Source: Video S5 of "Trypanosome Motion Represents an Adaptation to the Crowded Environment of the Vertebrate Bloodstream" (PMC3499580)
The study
The authors film bloodstream-form African trypanosomes (Trypanosoma brucei brucei, wild-type strain 427) at high speed in media of different viscosity, in blood and among micropillars, and compare the movement with computer simulations. Each cell has a single flagellum, attached along much of the cell body and free at the anterior end.

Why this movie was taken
It gives example recordings of swimming cells without pillars. Transmitted light, grey scale, no fluorescent marker. Panel A: medium of blood viscosity, glass slide, 200 fps, shown 10x slowed, 5x slowed and in real time (top to bottom). Panel B: blood viscosity, 800 µm deep microchannel, 500 fps, 20x, 10x and 5x slowed. Panel C: low viscosity, 800 µm microchannel, 1000 fps; left column 50x, 20x and 5x slowed, right column real time, 40x and 10x slowed. Tiles run at different speeds; small clocks at their upper left give elapsed ms. White text and arrows are the authors' annotations. No scale bar visible.

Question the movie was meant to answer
How do the cell body and flagellum move during swimming, and does this differ with viscosity or chamber?

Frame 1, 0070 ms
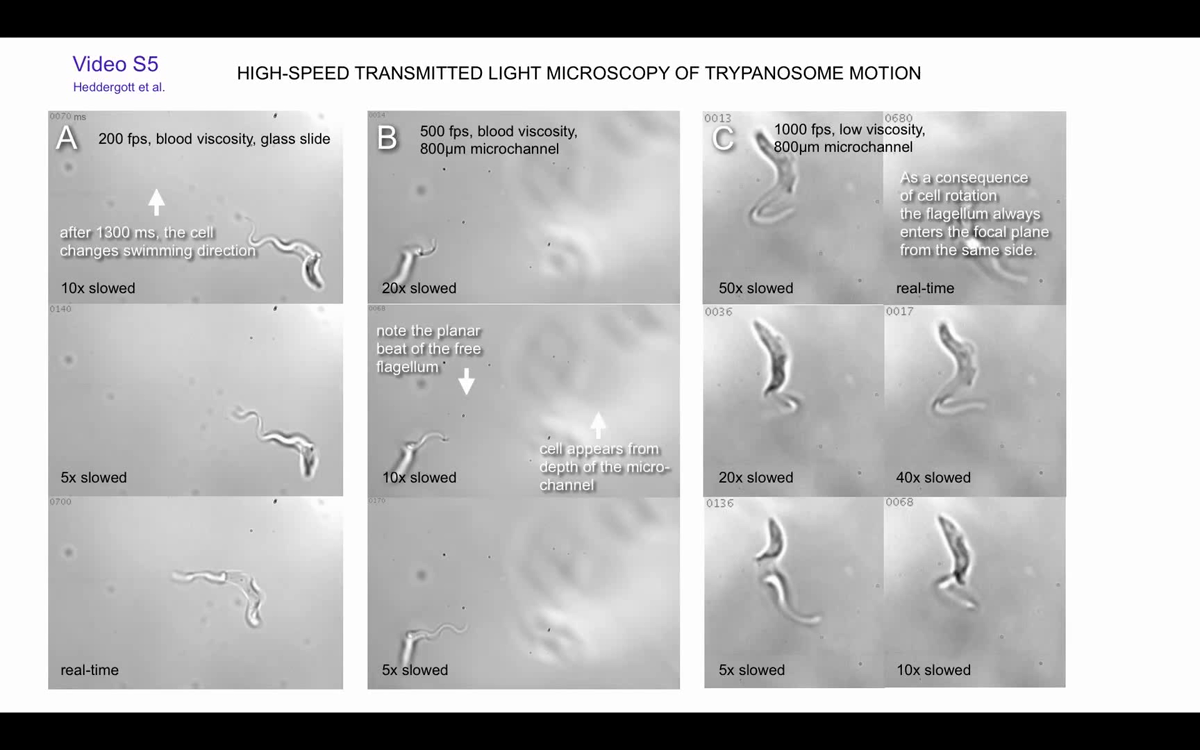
Each trypanosome is a single elongated cell driven by one flagellum, which emerges near the posterior end, runs attached along the body and continues as a free anterior tip. From other work, dynein on the 9+2 axoneme bends the flagellum, the paraflagellar rod stiffens it, and the attachment zone passes its bends to a flexible body caged in microtubules. Waves travelling tip to base normally pull the cell forward, flagellum first, and the flagellum's oblique course around the body helps turn the cell about its long axis. The recordings test how this coupling changes with viscosity and confinement.

The cells are already actively deforming. In A, tiles at 70, 140 and 700 ms apparently sample one recording; the cell carries several bends along its thin anterior and advances toward that end, so it is swimming forward at blood viscosity. In B only part of a cell is in view, its free flagellum curved differently in each tile. In C, at low viscosity, the anterior folds into a hook by 13–17 ms and is extended at 136 ms, when the middle of the cell fades from focus, so the bending is probably three-dimensional. Rotation itself cannot be judged from this frame.

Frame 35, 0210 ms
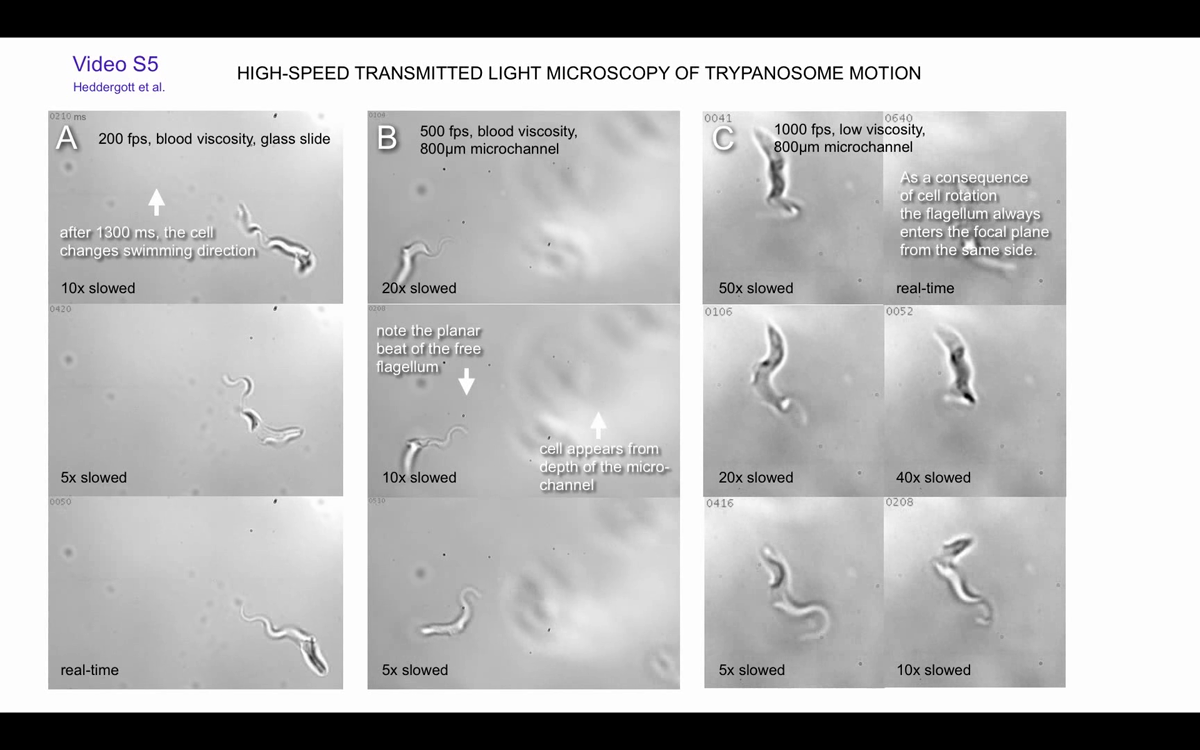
The trypanosomes keep cycling their bends through focus while creeping forward, as expected if flagellar waves both push and turn the cell. In C, the anterior hook of 13–22 ms foreshortens until only a stub remains in focus at 46–56 ms, so the flagellum has swung along the optical axis. By 70–82 ms it is back as a long process ahead of the body, and it curls again by 106 ms. At 376 ms the flagellum is reaching out straight, and a hook in the focal plane forms only by about 404–416 ms. This supports three-dimensional motion and fits rotation, although an out-of-plane beat alone could give the same views; the authors' same-side re-entry is the stronger test.

At blood viscosity, B's cell swims fully into view by about half a second, flagellum first. Its free tip stays in focus through successive S-bends, consistent with the planar beat noted there. A's real-time cell crosses the field and bends into a U; its reappearance at 50 ms is the clip restarting, not a reversal.

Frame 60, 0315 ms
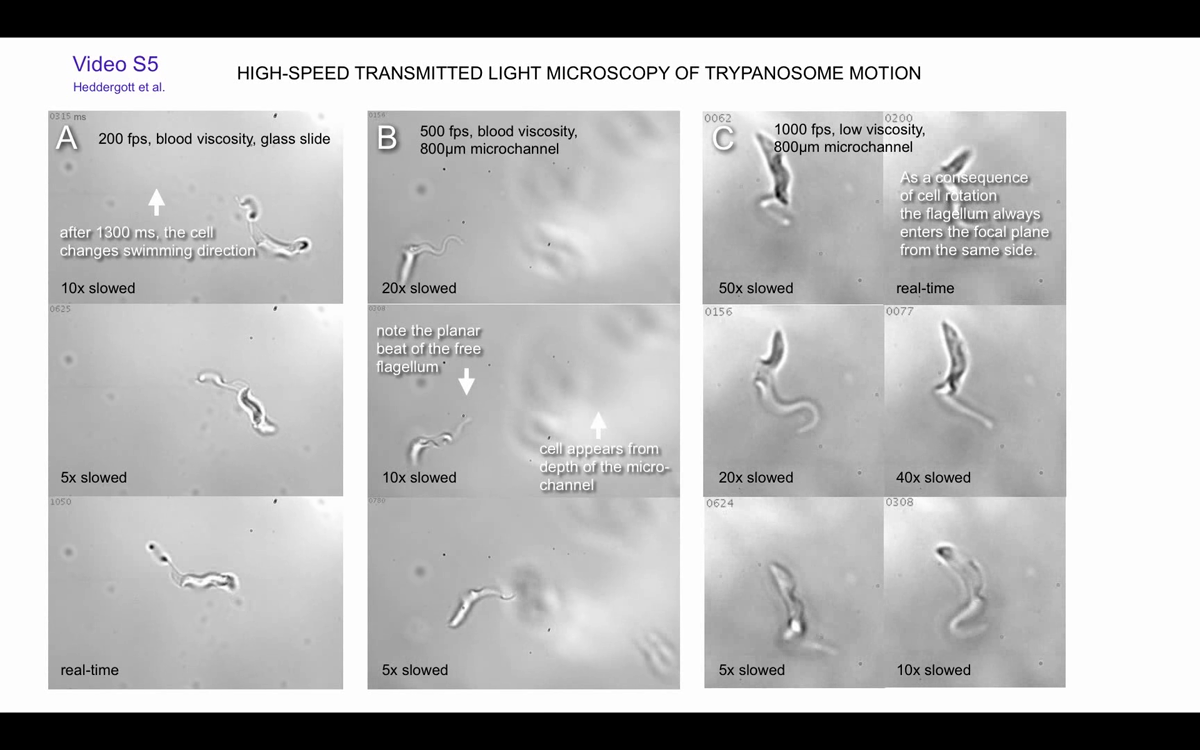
In low viscosity, the trypanosome of C swings its flagellum out of the focal plane and back within tens of milliseconds, as expected if three-dimensional waves turn the body. The stub seen at 47–55 ms lengthens from 59 ms into a full anterior process by 77 ms. After shortening and curling near 106–120 ms, the anterior extends again toward the same side by 130 ms and bends into a hook by 156 ms. It curls the opposite way at 308 ms, whereas the 416 ms view resembles 156 ms. A turn lasting roughly 260 ms could explain this, but side-to-side beating could also reverse the curl, so rotation is better supported, not proven.

At blood viscosity, A's cell crosses much of the field flagellum first between 50 and 1050 ms. Part of its anterior blurs at 315 ms, so its motion also has depth. B's cell keeps advancing behind its beating tip, while a defocused object ahead sharpens, probably another cell nearing focus.

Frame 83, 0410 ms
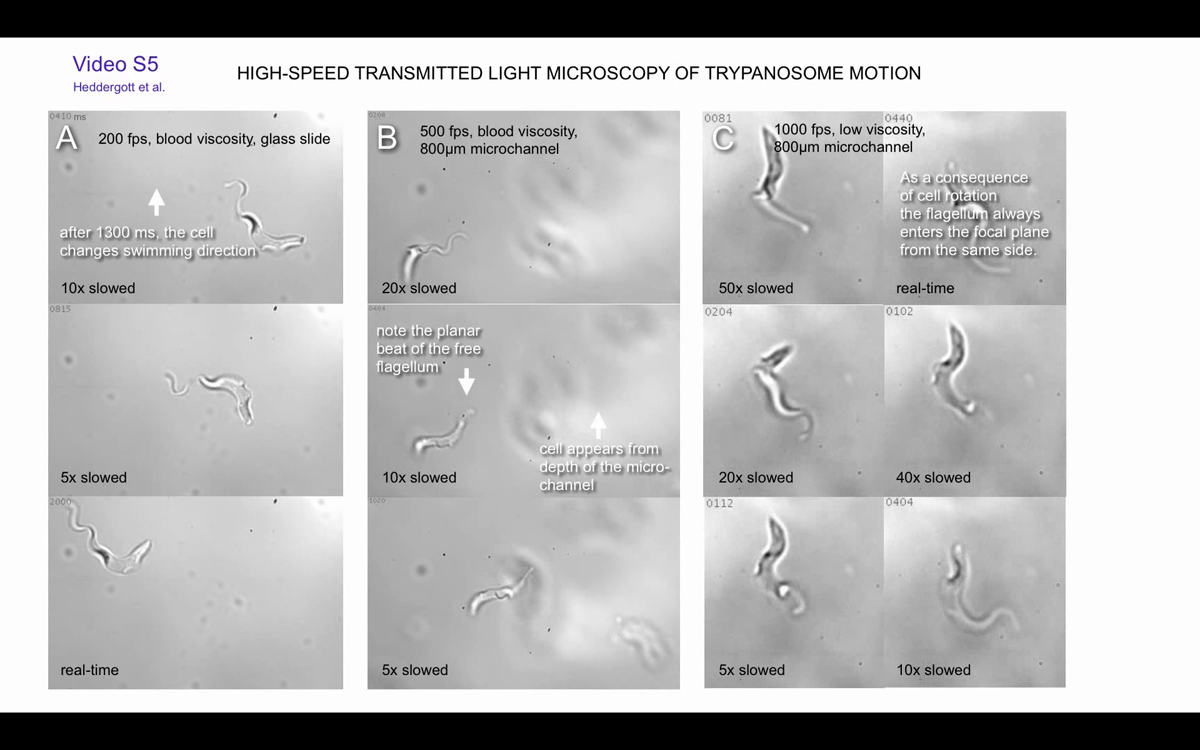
The flagellum of the low-viscosity cell (C) passes bends from its tip toward the body. The curve near the free end at 156 ms lies closer to the body by 180–190 ms, and a new hook forms at the tip by 198–204 ms. This is the direct evidence for tip-to-base waves, at roughly 20 beats per second. Meanwhile the posterior body shortens and tilts, as expected if it is being turned in depth. The anterior, straight and partly defocused at 376 ms, hooks on the same side as at 156 ms by about 404 ms. This fits a turn of about a quarter second, far slower than the beat.

A's cell (blood viscosity) changes its net heading by roughly 25 degrees between 1050 and 2000 ms with the flagellum still leading, so it steers rather than backs up. Asymmetric bending probably causes this. Its raised, U-shaped pose near 2000 ms resembles that at 400–500 ms, so body pose alone is a poor guide to heading. In B, a second elongated cell comes partly into focus.

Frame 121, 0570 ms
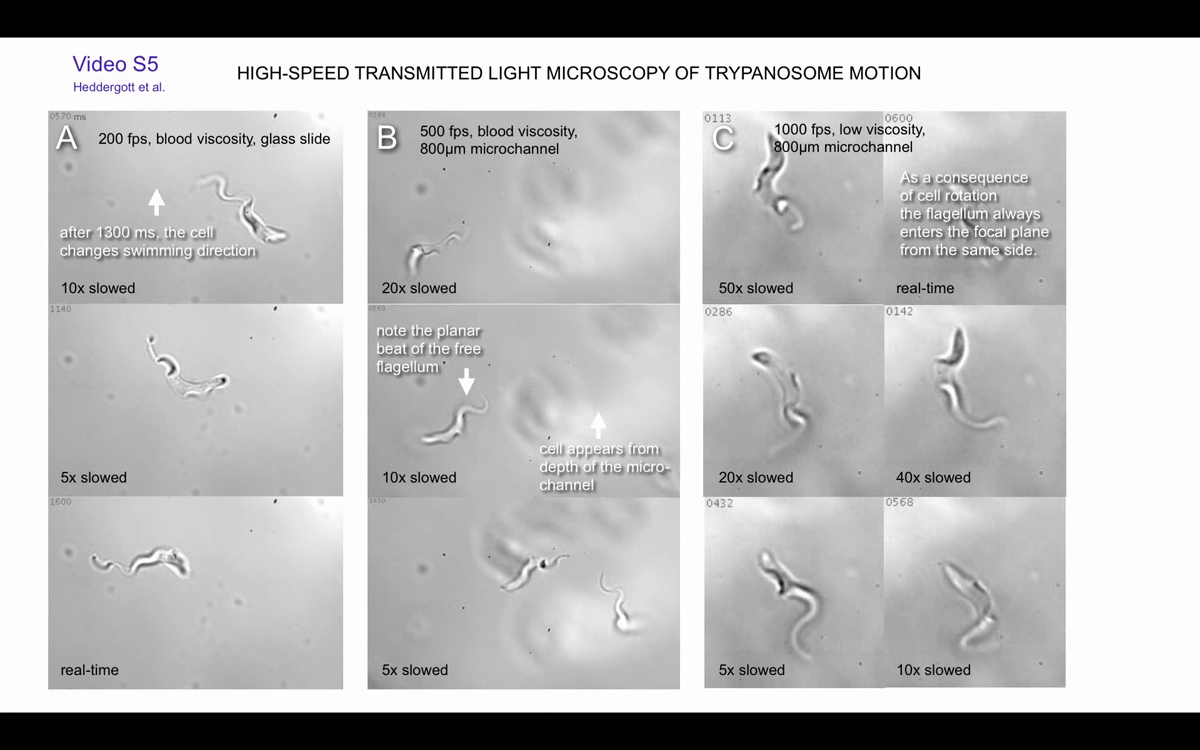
The low-viscosity cell (C) most probably rotates about its long axis, because whole-cell poses now repeat, not just flagellar hooks. The flagellum extends to the same side at 142 and 404 ms, curves similarly at 168 and 432 ms, and folds alike at 286 and about 550 ms. That gives a period of about 260 ms, strengthening the earlier quarter-second estimate; each turn would span roughly five beats. The posterior matches less well than the flagellum. Between these poses it narrows and tilts, so the beat probably twists the body through the obliquely attached flagellum. A slow, repeating out-of-plane swing is less likely but not excluded, and handedness remains unreadable.

At blood viscosity, A's cell probably turns about its long axis too: the beaded flagellum and U-shaped body at 1065-1140 ms repeat the view of 250-330 ms, about 0.8 s earlier, while the body arches the other way at 665-900 ms in between. In B, the second cell comes into sharp focus, showing its thin free flagellum, consistent with swimming up from depth.

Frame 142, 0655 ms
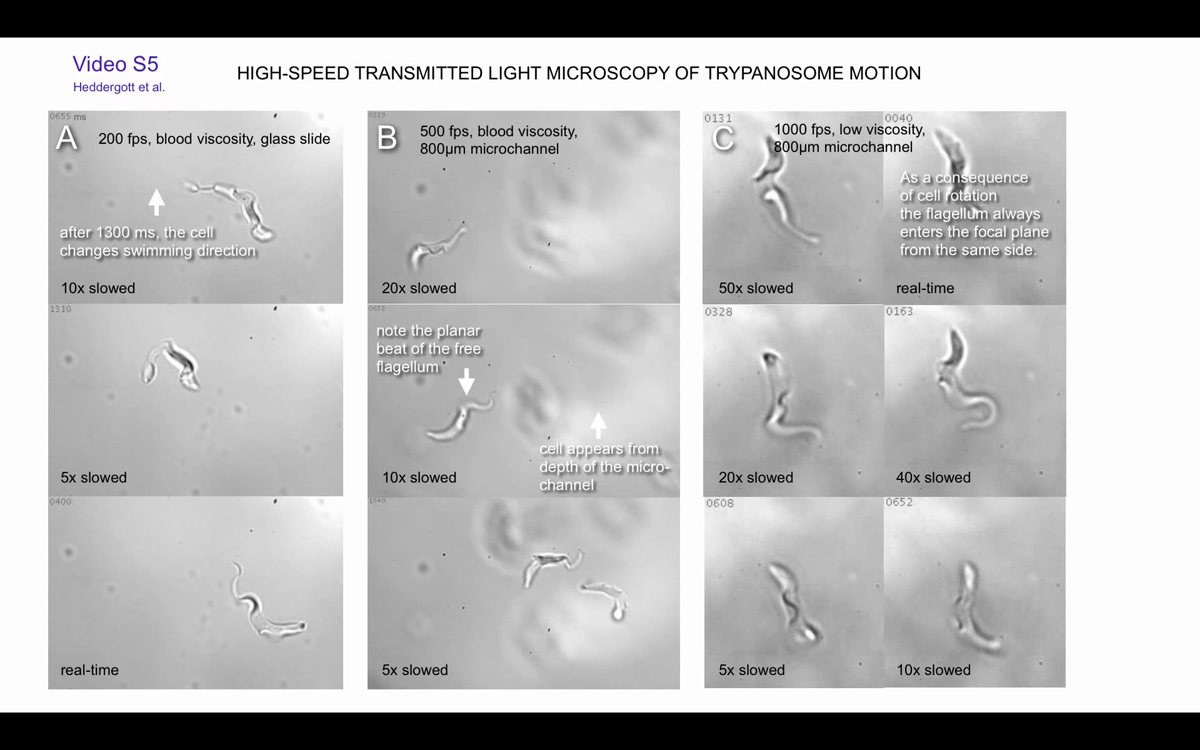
The low-viscosity cell (C) runs a fast flagellar beat on top of a slower change in body pose. Between about 298 and 316 ms its free flagellum sweeps from one side of the body to the other, close to half of a 50 ms beat. A side switch alone is therefore not evidence of rotation. Over 286–328 ms the posterior reorients more gradually, its end turning dark and compact as if tipping in depth. From 142 to 163 ms the extended tip curls into a tight hook while the body changes little, as expected if dynein starts each bend at the free end before the wave reaches the stiffer, attached part.

At blood viscosity, A's cell folds into an arch by 1310 ms, its tip swung over and down, matching the authors' turn at 1300 ms. The 1600 ms pose leads with the flagellum, so this is probably steering by a large asymmetric bend. B's second cell straightens its flagellum toward the first near 1550 ms, and the two tips come almost end to end; whether they touch cannot be judged, and both keep beating afterwards.

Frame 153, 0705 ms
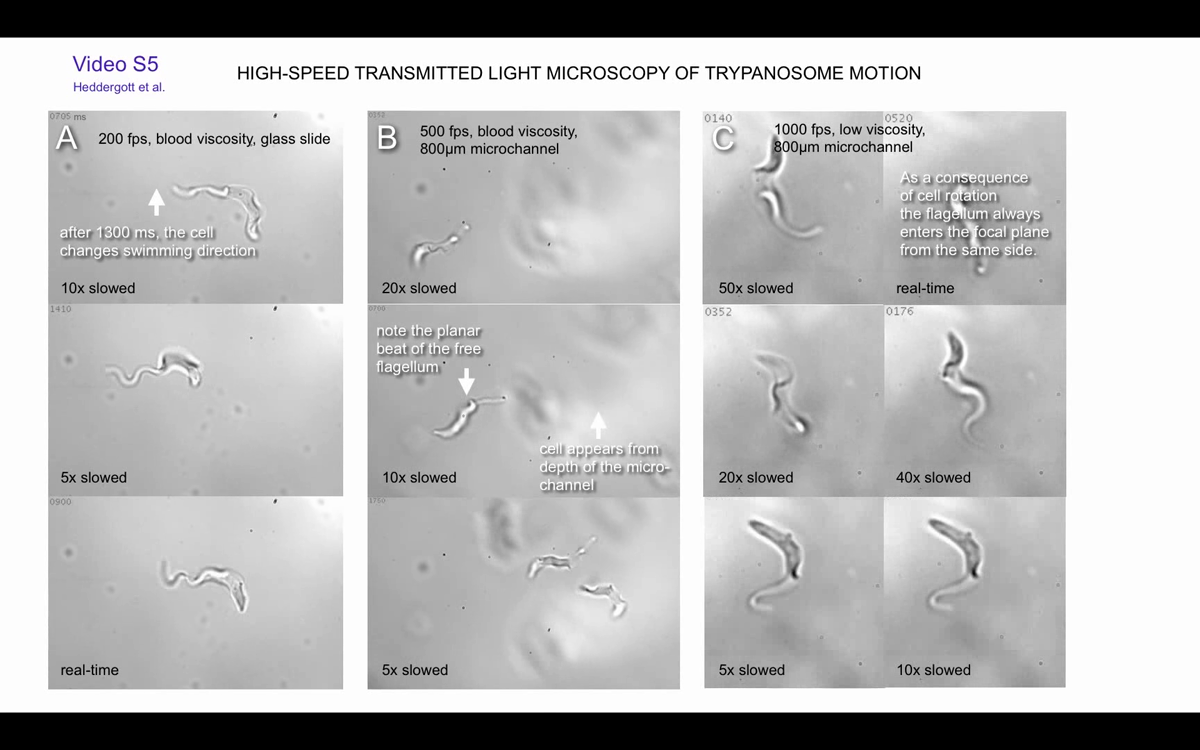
The low-viscosity cell (C) again sends a bend from the free flagellar tip toward its body. Between 163 and 176 ms its tight tip hook opens as the curve moves inward, and the tip bends anew, repeating the tip-to-base wave. From 328 to 352 ms the flagellum foreshortens to a bright end while the posterior changes from dark and compact to pale and broad, so both ends shift in depth. The 608 ms view resembles 346–352 ms, and the flagellum extends to the usual side by 688 ms. This fits a turn of about 260 ms, although the posterior matches imperfectly.

At blood viscosity, A's arched cell re-extends a wavy flagellum by 1410 ms, now leading along a line turned away from its 900 ms path, so the arch at 1310 ms did accompany a real change of heading. In B, the first cell's flagellum looks straight, then beaded, at several separate times (about 350, 700 and 1720 ms), as a planar beat would seen nearly edge-on; probably rolling has turned the beat plane, though nonplanar bending is possible.

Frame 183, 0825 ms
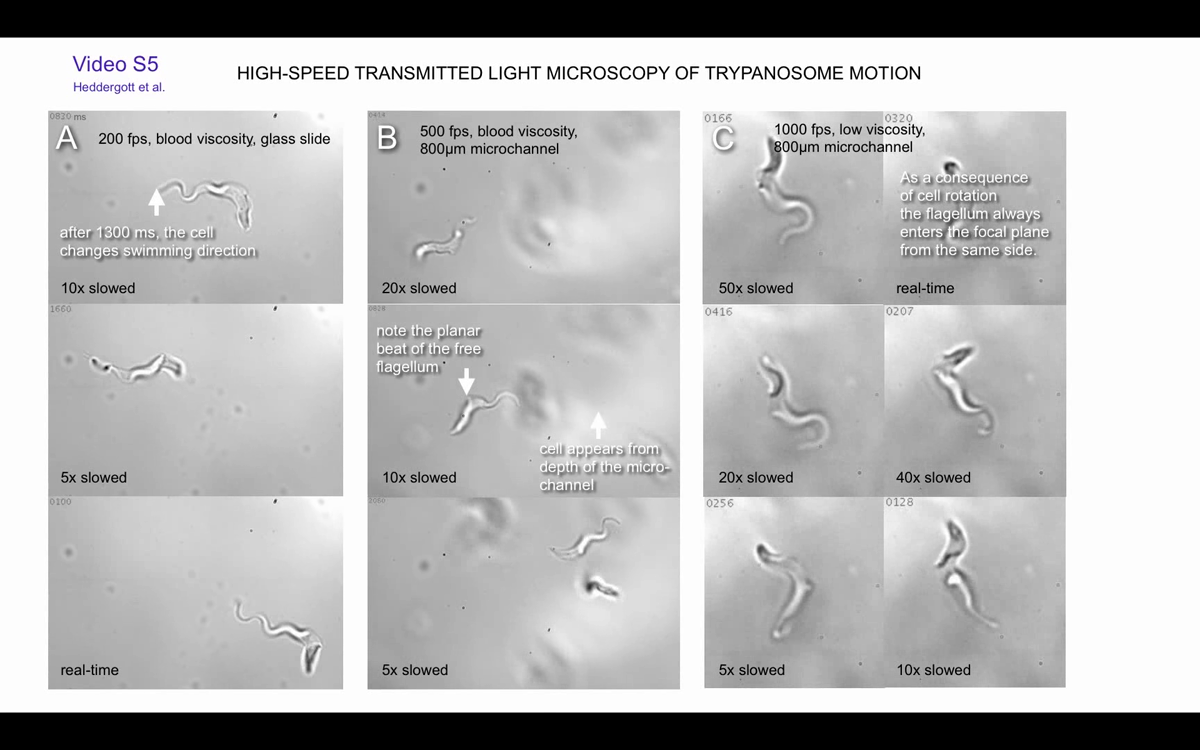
The low-viscosity cell (C) again completes what looks like one turn in about 256 ms, still roughly five beats. Its flagellum shrinks to bright spots in depth at 352–360 ms, reaches out on the usual side by 384 ms and curls into a hook at 416 ms that closely matches 160 ms. It likewise lies on the opposite side at both 0 and 256 ms. The posterior matches less well in these pairs, so the whole cell probably also tilts or wobbles. Between 176 and 207 ms the posterior swings sideways as waves run down the flagellum, as expected when attached axonemal bends flex and turn the body.

At blood viscosity, B's first cell changes from a nearly straight flagellum to an open S, supporting a beat plane that rolls with the body. The second cell's leading flagellar end turns dark and blurred while its posterior, bright and blurred before, comes into focus, so it is probably swimming steeply through the focal plane, flagellum first. In A, the flagellum still leads at 1660 ms, its tip defocused.

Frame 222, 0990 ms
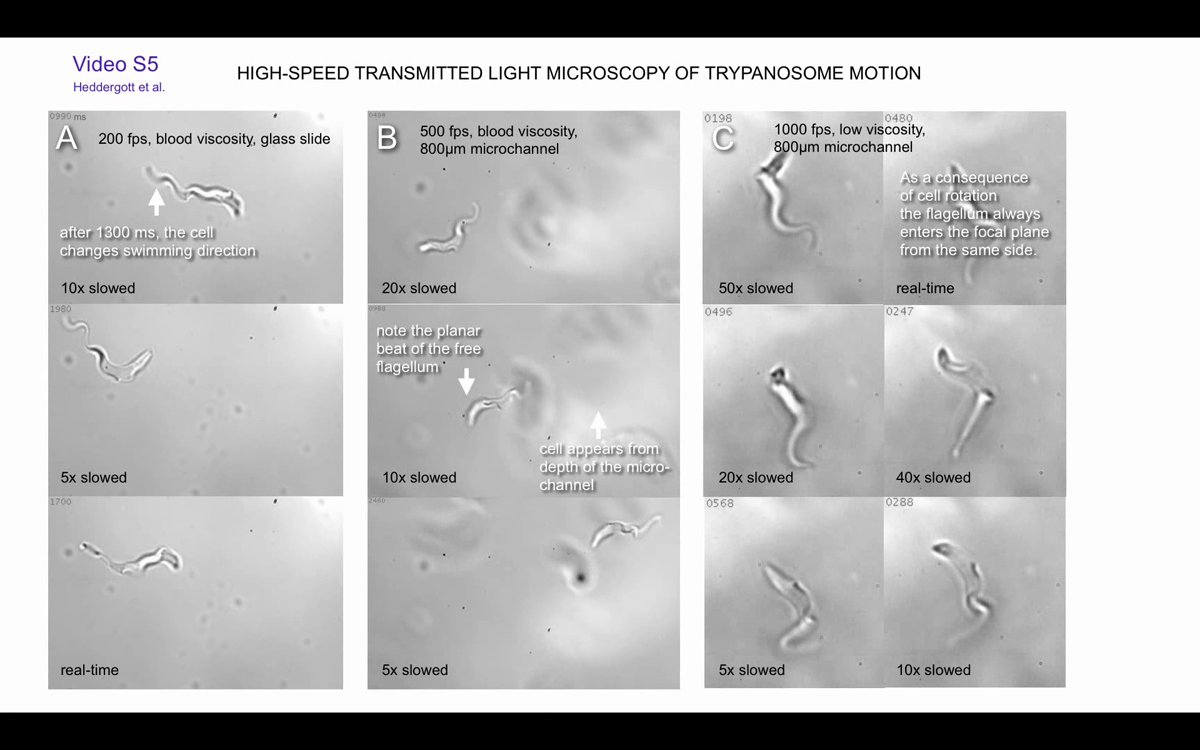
The low-viscosity cell (C) gives its clearest beat timing so far: the free flagellum hooks at 416 ms, reaches out by 442 ms and hooks again on the same side at 464–468 ms. This repeat of about 50 ms confirms roughly 20 beats per second. Because the posterior changes much less than the flagellum over that cycle, dynein-driven bending apparently runs faster than body turning. The 207 and 464 ms poses broadly match, again giving about one turn in 260 ms. At 496 ms, however, the posterior is dark and compact, unlike its pale, elongated form near 234–241 ms, so turning is probably uneven or combined with wobble, and my period is only approximate.

At blood viscosity, A's cell raises its flagellum by 1980 ms with the body in a U behind it, the same view as at 415-500 ms. This is therefore probably a phase of its slow roll rather than a new steering stroke. B's second cell shrinks to a dark spot, probably seen end-on as it leaves the focal plane, while the first swims on flagellum first.

